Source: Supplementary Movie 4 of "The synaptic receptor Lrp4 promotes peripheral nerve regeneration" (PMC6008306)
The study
The authors use a laser to cut spinal motor nerves completely in living 5-day-old zebrafish larvae, film what follows, and test whether the synaptic receptor gene lrp4 plays a part in regeneration.

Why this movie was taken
It is the wild-type sibling recording, to be compared with a similar one from an lrp4 mutant. All motor neurons express GFP (green, motor axons). Schwann cell membranes carry mRFP (magenta) from a sox10 transgene. Single panel, lateral view of a motor nerve. The movie opens with a labelled pre-lesion view; the time lapse itself starts about 9 h (540 min) after the cut, and the printed clock, in minutes, reads 1220 min in the last frame. The framing differs between the first and last frames. Frame interval not stated. Scale bar 10 µm. Coloured arrows were added by the authors; the description uses yellow for Schwann cell membranes and green for axons, but the available text does not explain the cyan ones.

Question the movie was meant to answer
What do Schwann cell membranes and motor axons look like over the hours after a nerve cut, and how do they relate in space and time?

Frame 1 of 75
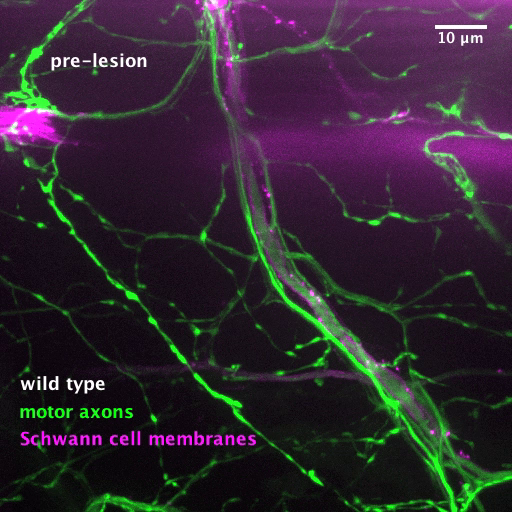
The spinal motor nerve is intact here: its axons, filled with GFP, run as one continuous bundle from the proximal, spinal cord side out into the trunk muscle. Schwann cell membranes, marked by sox10-driven mRFP, follow the same path, forming a sleeve along and between the axon fascicles with scattered bright puncta that may be vesicles or membrane folds. Thinner axon branches leave the trunk and spread over the muscle, and their beaded swellings are probably presynaptic varicosities, although no synaptic marker is shown. Through these contacts motor neurons drive swimming, while Schwann cells support and insulate the axons. Another beaded branch runs alongside without obvious mRFP, so glial cover is concentrated on the main nerve. The intense mRFP patch beside it could be another sox10-lineage cell, such as a pigment cell.

Complete transection will separate the distal axons from their cell bodies. In other nerve injuries such axons fragment and are cleared, and Schwann cells change shape and then help guide regrowth. The experiment asks whether the glial membranes persist or reorganise once axons are lost, and whether regrowing axons follow them. This wild-type recording sets the reference for the lrp4 mutant, and this frame gives the uninjured arrangement of axons and glia.

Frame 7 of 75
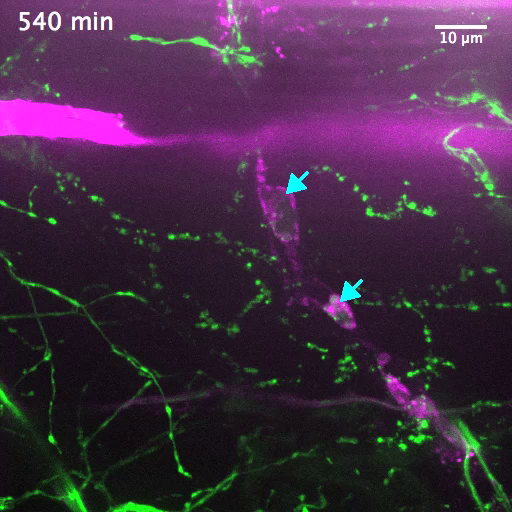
In the nine unfilmed hours since the cut, the distal motor axons have lost their supply from the spinal cord and largely fragmented. The continuous GFP bundle is gone, and rows of GFP beads mark the former branches. The long beaded branch beside the nerve has also disappeared, so the cut nerve probably supplied it. Nearby branches remain continuous, probably because another nerve supplies them, which argues against general toxicity or bleaching. A few continuous axon segments at the distal end may be spared or supplied from elsewhere.

Schwann cells persist along the old nerve path, but their sleeve has become swollen, uneven mRFP-bounded profiles joined by thin strands. The arrowed profiles enclose GFP, suggesting that Schwann cells are engulfing axon debris, although macrophages could contribute unseen. At the proximal stump, axons end in a tuft with one process pointing sideways, possibly an early, misdirected sprout; no axon yet visibly bridges to the distal glia.

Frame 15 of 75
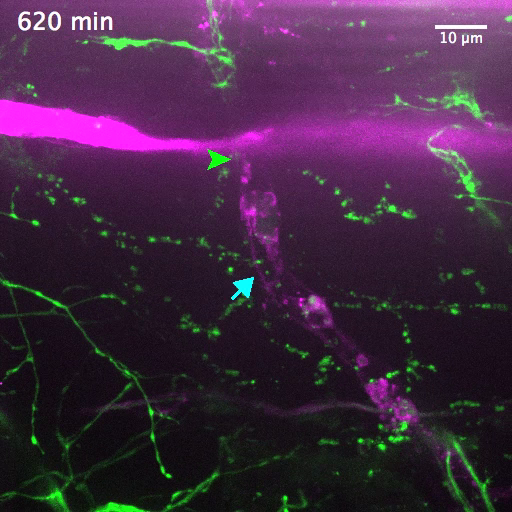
The Schwann cells are actively remodelling while axons begin to regrow from the proximal stump. The most proximal Schwann profile, a single mRFP-bounded chamber at 540 min, gradually becomes two-lobed, with diffuse GFP mostly confined to its distal lobe. The next profile changes from a compact wedge to a rounder body with GFP-containing pockets. This fits engulfed axon debris being sorted and digested in phagocytic compartments, although degradation itself is not shown. Thin membrane strands still link the swollen regions and are clearer beside the proximal profile, so the glial path persists as it changes shape.

At the stump, allowing for tissue drift, the axon tuft extends about 5 µm toward the distal nerve, and the sideways process also lengthens, supporting its reading as a misdirected sprout. The dim GFP at the authors' arrowhead was partly present earlier, so I cannot call it a crossing axon. Debris along former branches barely changes, suggesting that clearance is slower there.

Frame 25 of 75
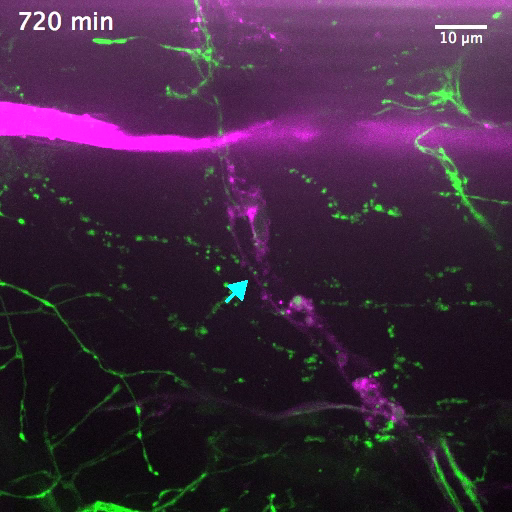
At least one motor axon has now crossed the lesion and is growing along the persisting Schwann cell path. By 720 min a thin GFP process runs from the stump, past the intense mRFP patch, and along one edge of the proximal Schwann profile to about its waist. The dim GFP I hesitated over at 620 min was therefore probably its leading end. The authors' arrowhead advances about 8 µm in 30 min; afterwards the trailing axon mainly brightens and becomes continuous, and I cannot trace it confidently farther down.

The Schwann membranes precede the axon here, consistent with guidance, though shared tissue boundaries could also steer it. The proximal profile narrows as membrane gathers into a bright node and a gap opens beside the strand on the axon's side; whether contact drives this is unclear.

At the stump another sideways sprout curls out, while the older misdirected process thins and nearly breaks, suggesting that errant growth is being withdrawn or is degenerating.

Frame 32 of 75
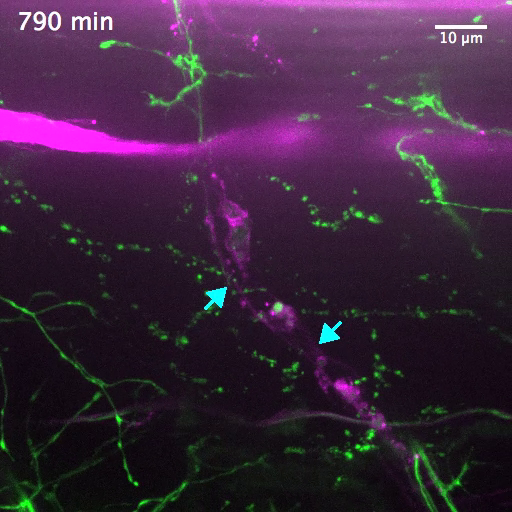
The first axon is still advancing along the Schwann path, but as a very thin process. Its thicker, GFP-bright part ends beside the proximal profile at about 740 min and then dims between the intense mRFP patch and that profile. Nearby debris keeps its brightness, so bleaching is unlikely; the axon has probably thinned or sunk slightly out of focus. A faint GFP line nevertheless follows the lateral Schwann strand to the upper arrow by about 760 min, and by 780-790 min it reaches about 6 µm beyond, curving toward the next profile. The strand carried almost no GFP before an axon arrived, so this is not spillover from the glial label. The axon is extending on membrane that was already there, consistent with guidance but not proof of it.

The Schwann cells keep remodelling. The proximal membrane node opens into a small chamber, GFP in the next profile gathers into a compact spot, probably debris concentrated in a phagosome, and the frothy distal profile condenses. The links between profiles are thin but stay connected past the second arrow.

At the stump, the older misdirected process pulls back about 4 µm, mostly by 740 min, but persists with a bulbous tip. This favours retraction over the degeneration I considered earlier. The curled sprout lengthens, and a thin process extends from the opposite side.

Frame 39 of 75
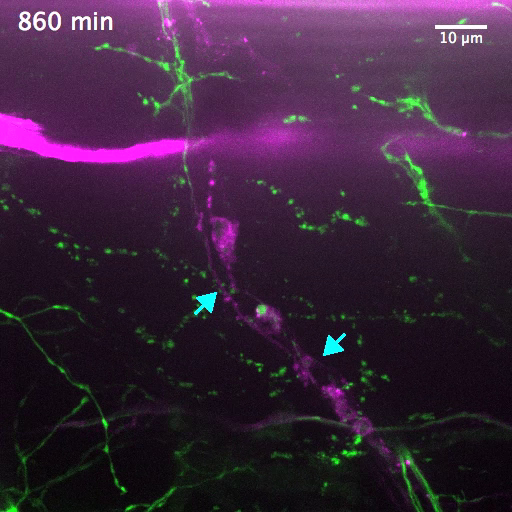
The regrowing axon now spans much of the Schwann path, while thicker GFP follows behind it. The thin process passes the upper arrow, runs over the middle profile by about 830 min and comes close to the second arrow by 860 min, roughly 45-50 µm past the lesion. Since 770 min that is about 15 µm per hour, steady growth-cone advance rather than brief probing. From about 840 min a brighter process also extends past the intense mRFP patch, reaching 9-11 µm by 860 min on the same line as the thin axon. It is probably a follower or a thickening of the first axon, although the patch edge sharpens at the same time and focus may contribute.

The proximal Schwann cell changes shape quickly here. Its elongated profile collapses into a compact body and sends a beaded membrane process back toward the stump, while the lateral strand carrying the axon persists. At the second arrow, membrane links to the distal profile become clearer, so the glial path is maintained as the axon arrives. The GFP spot in the middle profile remains, suggesting that debris digestion is incomplete.

At the stump, the tuft loosens, the curled sprout becomes thin and beaded, and the older misdirected process loses its bulbous tip.

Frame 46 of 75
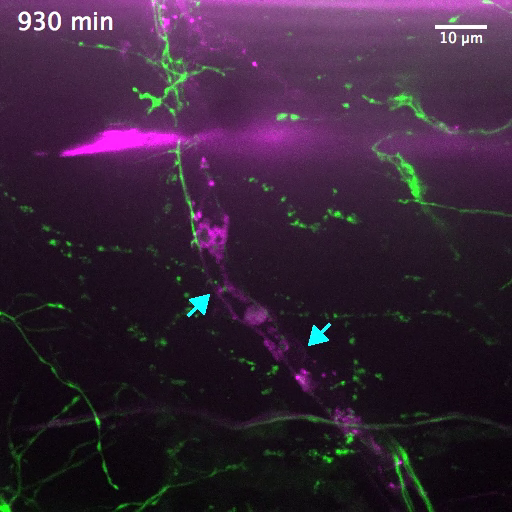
A thicker motor axon process now advances along a route the first thin axon has already taken. Beyond the mRFP patch its bright GFP lengthens from about 10 to 22 µm, fastest until about 890 min, and brightens steadily. A fainter line continues ahead of its tip to the upper arrow, so it is probably a follower, or several, growing on the pioneer, although the first axon could itself be thickening. In other wild-type recordings of this study, followers also join a pioneer. By 930 min the tip forks slightly beside the proximal Schwann profile, and fine side processes emerge near the patch. Farther on, the thin axon becomes continuous over the middle profile and reaches the second arrow by about 890 min, roughly 50 µm past the lesion.

The proximal Schwann cell opens into a vacuolated mesh beside the lateral strand, which lined the route well before the thick tip came. In the middle profile, the compact GFP spot loses most of its signal between 880 and 920 min, while mRFP there persists. This fits phagosome acidification and digestion, because GFP is more acid-sensitive than mRFP, although a focal shift is possible. Distal membrane separates into clumps joined by thin strands.

At the stump, a sideways sprout thickens and branches, so misdirected growth has not stopped.

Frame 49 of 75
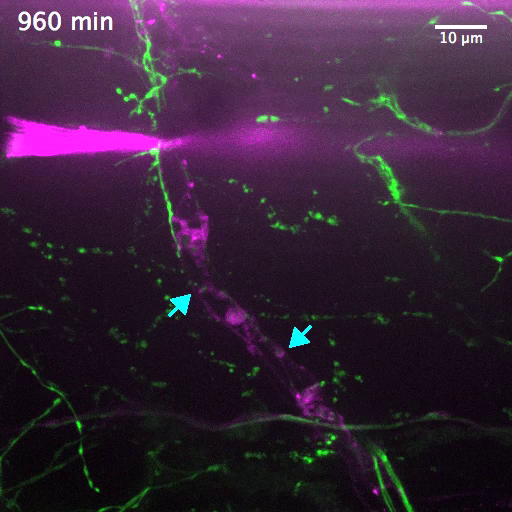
The thick process advances along the proximal Schwann cell but does not hold all its gains, while thin axons occupy more of the glial path. By 940 min its forked end has become a single tip, by 950 min the tip nears debris just before the upper arrow, and at 960 min it sits only about 1 µm ahead of its 930 min position. A side branch near the intense mRFP patch lengthens until 950 min, then dims and shortens, so exploratory branches are unstable. In earlier work on these nerves, wild-type growth cones also repeatedly extended and retracted (PMC6396928).

A second, fainter GFP line is now visible on the other side of the proximal Schwann cell, following its beaded process and mesh edge and meeting the thin axon over the middle profile. It may be another axon or the first one shifted sideways. By 950 min a faint branch leaves it toward the bead row of a former lateral branch. The stump sprout I described as thickening is now thin and beaded, consistent with withdrawal or degeneration.

Schwann membrane keeps shifting under these axons: one distal clump moves about 4-5 µm away from the lesion, mostly between 930 and 950 min, and joins its neighbour, while thin parallel strands span the gap.

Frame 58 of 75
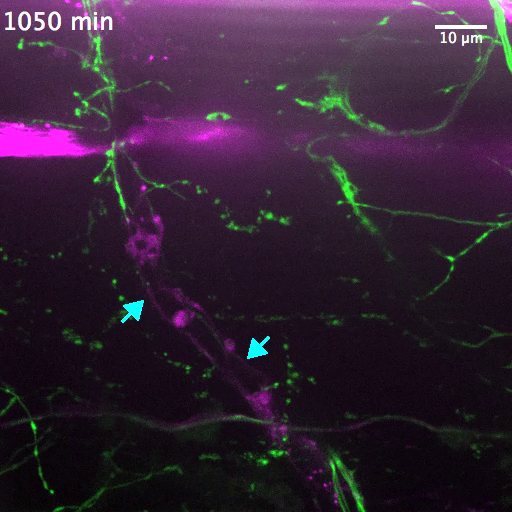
The thick process loses ground while thin axons keep the Schwann path occupied and a sideways branch strengthens. The thick process still lies along the proximal Schwann cell at 980 min, but by 990 min its bright GFP ends near that cell's upper edge, roughly 8 µm back. Neighbouring axons stay sharp, so this is probably retraction. By 1040 min its tip has fine processes touching Schwann membrane again.

On the other side of that cell, a thin GFP line can now be followed from the lesion along the beaded Schwann process, past the mesh and over the middle profile to the second arrow, roughly 45 µm. At least one pioneer axon therefore spans most of the old nerve path on glial membrane, and it stays while the thick process withdraws.

The branch toward the debris of a former lateral branch, faint earlier, becomes bright from about 1030 min. It leaves the Schwann process, forks by 1050 min and reaches the bead row. It may be retaking an old muscle route or straying; either way, it leaves visible glial cover.

The proximal Schwann cell opens into a mesh around round, vacuole-like spaces. Farther on, bulky membrane gives way to two slender, parallel strands, as if the glia are becoming tubular again along the path.

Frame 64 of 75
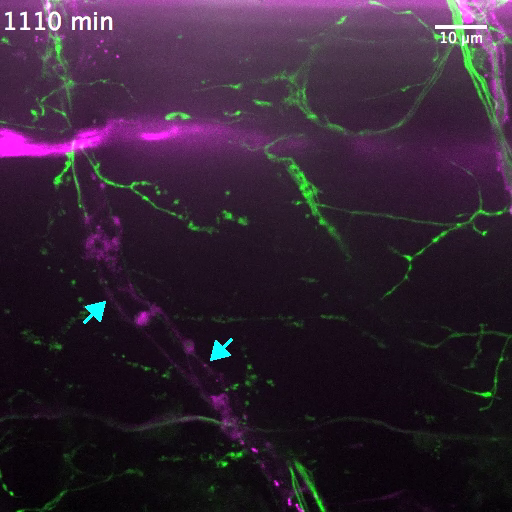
The sideways axon is the process gaining most, while the thick process on the Schwann path remains unstable and a thin axon there persists. The sideways process brightens from the lesion onward, and its lower fork, only about 3 µm long at 1080 min, lengthens to roughly 11 µm by 1110 min. It now approaches the far part of the bead row left by the former lateral branch, which favours retaking an old muscle route over straying. Most of its length lacks visible mRFP, so local muscle or matrix cues may steer it.

At 1070 min the thick process is continuous along the proximal Schwann cell almost to the upper arrow, but by 1080 min its visible end is about 8-12 µm back; it reaches midway along the cell at 1090 min, then shortens and thins. Such a jump may mean a fine distal segment moves in and out of focus, so retraction is less secure here.

The thin GFP line on the other side of that cell barely changes meanwhile, running from the lesion past the vacuolated mesh onto the far strand. The glial path is therefore stably occupied by a slender axon even though its thicker companion comes and goes.

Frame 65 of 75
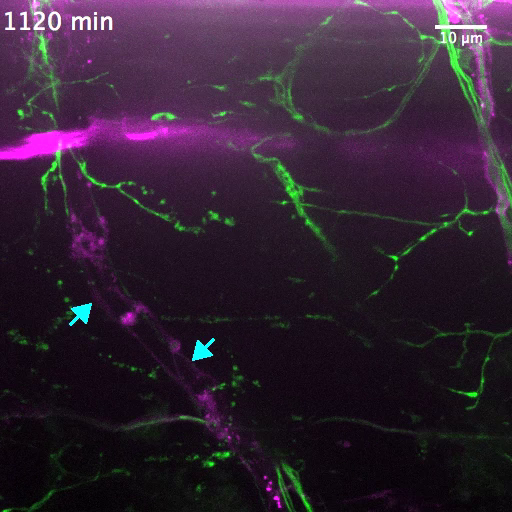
A third axon branch, just past the lesion, is now the fastest-growing process. At 1110 min it ended in a bulbous swelling beside the intense mRFP patch. By 1120 min, allowing for tissue drift, its GFP reaches about 5 µm farther distally as a thin process that turns to run roughly parallel to the nerve. It lies outside the visible Schwann membrane and heads toward a faint bead row left by a lost branch, so, like the sideways axon, it may be reusing an old muscle route. The earlier side branch here shortened again, so this gain may not last.

The thick process and the sideways axon roughly hold their positions, and the Schwann mesh and parallel strands barely change. The thin axon on the glial path also holds, with GFP continuous along the beaded Schwann process, past the mesh edge and onto the far strand.

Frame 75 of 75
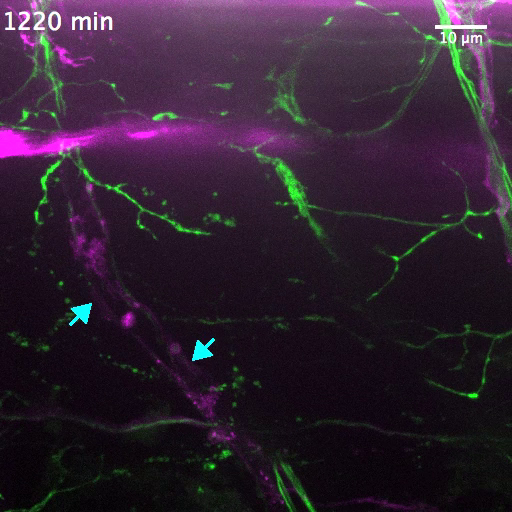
Two kinds of regrowth now last: slender axons on the Schwann path and thicker branches outside it. The thick process on the near side of the proximal Schwann cell shortens by 1140 min and is nearly gone from 1150 min, with neighbouring axons still bright, so this is probably withdrawal; a faint thread remains in its place. On the far side, the thin axon still runs from the lesion past the mesh and along the far strand. Around 1170-1180 min a brighter process extends along its first 14 µm or so, then dims again by 1200-1220 min, probably another follower that does not hold.

The third branch, whose gain I doubted, persists and thickens. The sideways axon also strengthens, extends about 3 µm just past the old bead cluster, and sends out a side branch around 1190-1200 min that forks by 1220 min, like new arborisation on muscle.

The Schwann mesh condenses into clumps, and the two slender strands endure with little of the bulky membrane seen at first, probably moving back toward a tubular form. At the stump, misdirected sprouts lengthen and a branched mRFP-positive process appears, perhaps a Schwann or pigment cell. More than 11 h after filming began, pioneers span most of the old path, but thicker regrowth along it has not stabilised.

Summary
Spinal motor axons and Schwann cells share a nerve path: axons drive muscle, and glia ensheathe them. By about 540 min after the cut, the severed axons have largely fragmented, while Schwann cells persist as swollen, linked profiles, some enclosing GFP, probably debris. The stump sprouts early, partly sideways. By 720 min one axon has crossed and follows the proximal Schwann membrane. It then thins but keeps growing along the Schwann path, passing the upper arrow by about 780 min and nearing the second arrow, roughly 50 µm past the lesion, by 860-890 min. From 840 min a thicker process, probably a follower, grows on the same route to 930-950 min, repeatedly shortens from 960 min and is nearly gone by 1150 min. A thin axon on the other side of the proximal Schwann cell, visible from about 940 min and traceable to the second arrow by 1020 min, persists to the end. A sideways axon, faint at 950 min and bright from 1030 min, and a third branch, extending from 1110 min, grow outside visible glia and last to 1220 min. Schwann cells meanwhile lose bulky membrane and keep long, slender strands. Regrowth thus pairs early, lasting pioneers with thicker processes that often fail.

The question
Largely answered for this nerve. Schwann membranes outlast the axons and precede regrowth: they lie along the old path when filming begins, swollen and uneven, and thin strands keep it largely continuous (frames 7, 25, 46, 58, 75). The first axon grows on these strands, and GFP lines remain on them to the end (frames 32, 39, 58, 75). As axons occupy the path, the bulky glial membrane shrinks and two slender parallel strands remain (frames 58-75); bright membrane falls from about 11% to 3% of the distal stretch. In the companion lrp4 mutant recording the membranes stay clumped, but few axons reach them there, so glial change and axon contact cannot be separated. Thick late branches also leave the path (frames 58-75), so visible glia are not needed everywhere. The movie cannot show that Schwann cells guide axons; in other work, larvae lacking Schwann cells failed to regrow motor axons to their targets (PMC7957880). The first nine hours are unfilmed, and focus limits tracing of thin axons.

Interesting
1. Slender axons persist while the thick process beside them comes and goes. Pioneers may hold firm contact with glia, and followers may need something more. The difference in stability is clear; the pioneer and follower identities are likely but unproven. Single-axon labels with a Schwann membrane marker would test it.

2. The sideways axon meets the bead row of a lost branch and arborises there. Muscle, matrix or residual debris may mark old routes without visible glia. The overlap is clear; retargeting is moderately likely. Photoconverting branches before the cut and imaging a postsynaptic marker would test this.

3. GFP in the middle Schwann profile condenses, then falls by about 70% between 880 and 920 min while mRFP remains. Lateral bead rows fade slowly instead, losing roughly 30-70% over 11 h. Schwann phagosomes may digest debris in a late, rapid step. Confidence is moderate, since focus could contribute. A pH-stable axon label with lysosome and macrophage reporters would test it.

4. Continuous axon segments at the distal end survive to 1220 min, and similar ones survive in the mutant recording. They may be supplied by another nerve or degenerate unusually slowly. Cutting neighbouring nerves would distinguish these.

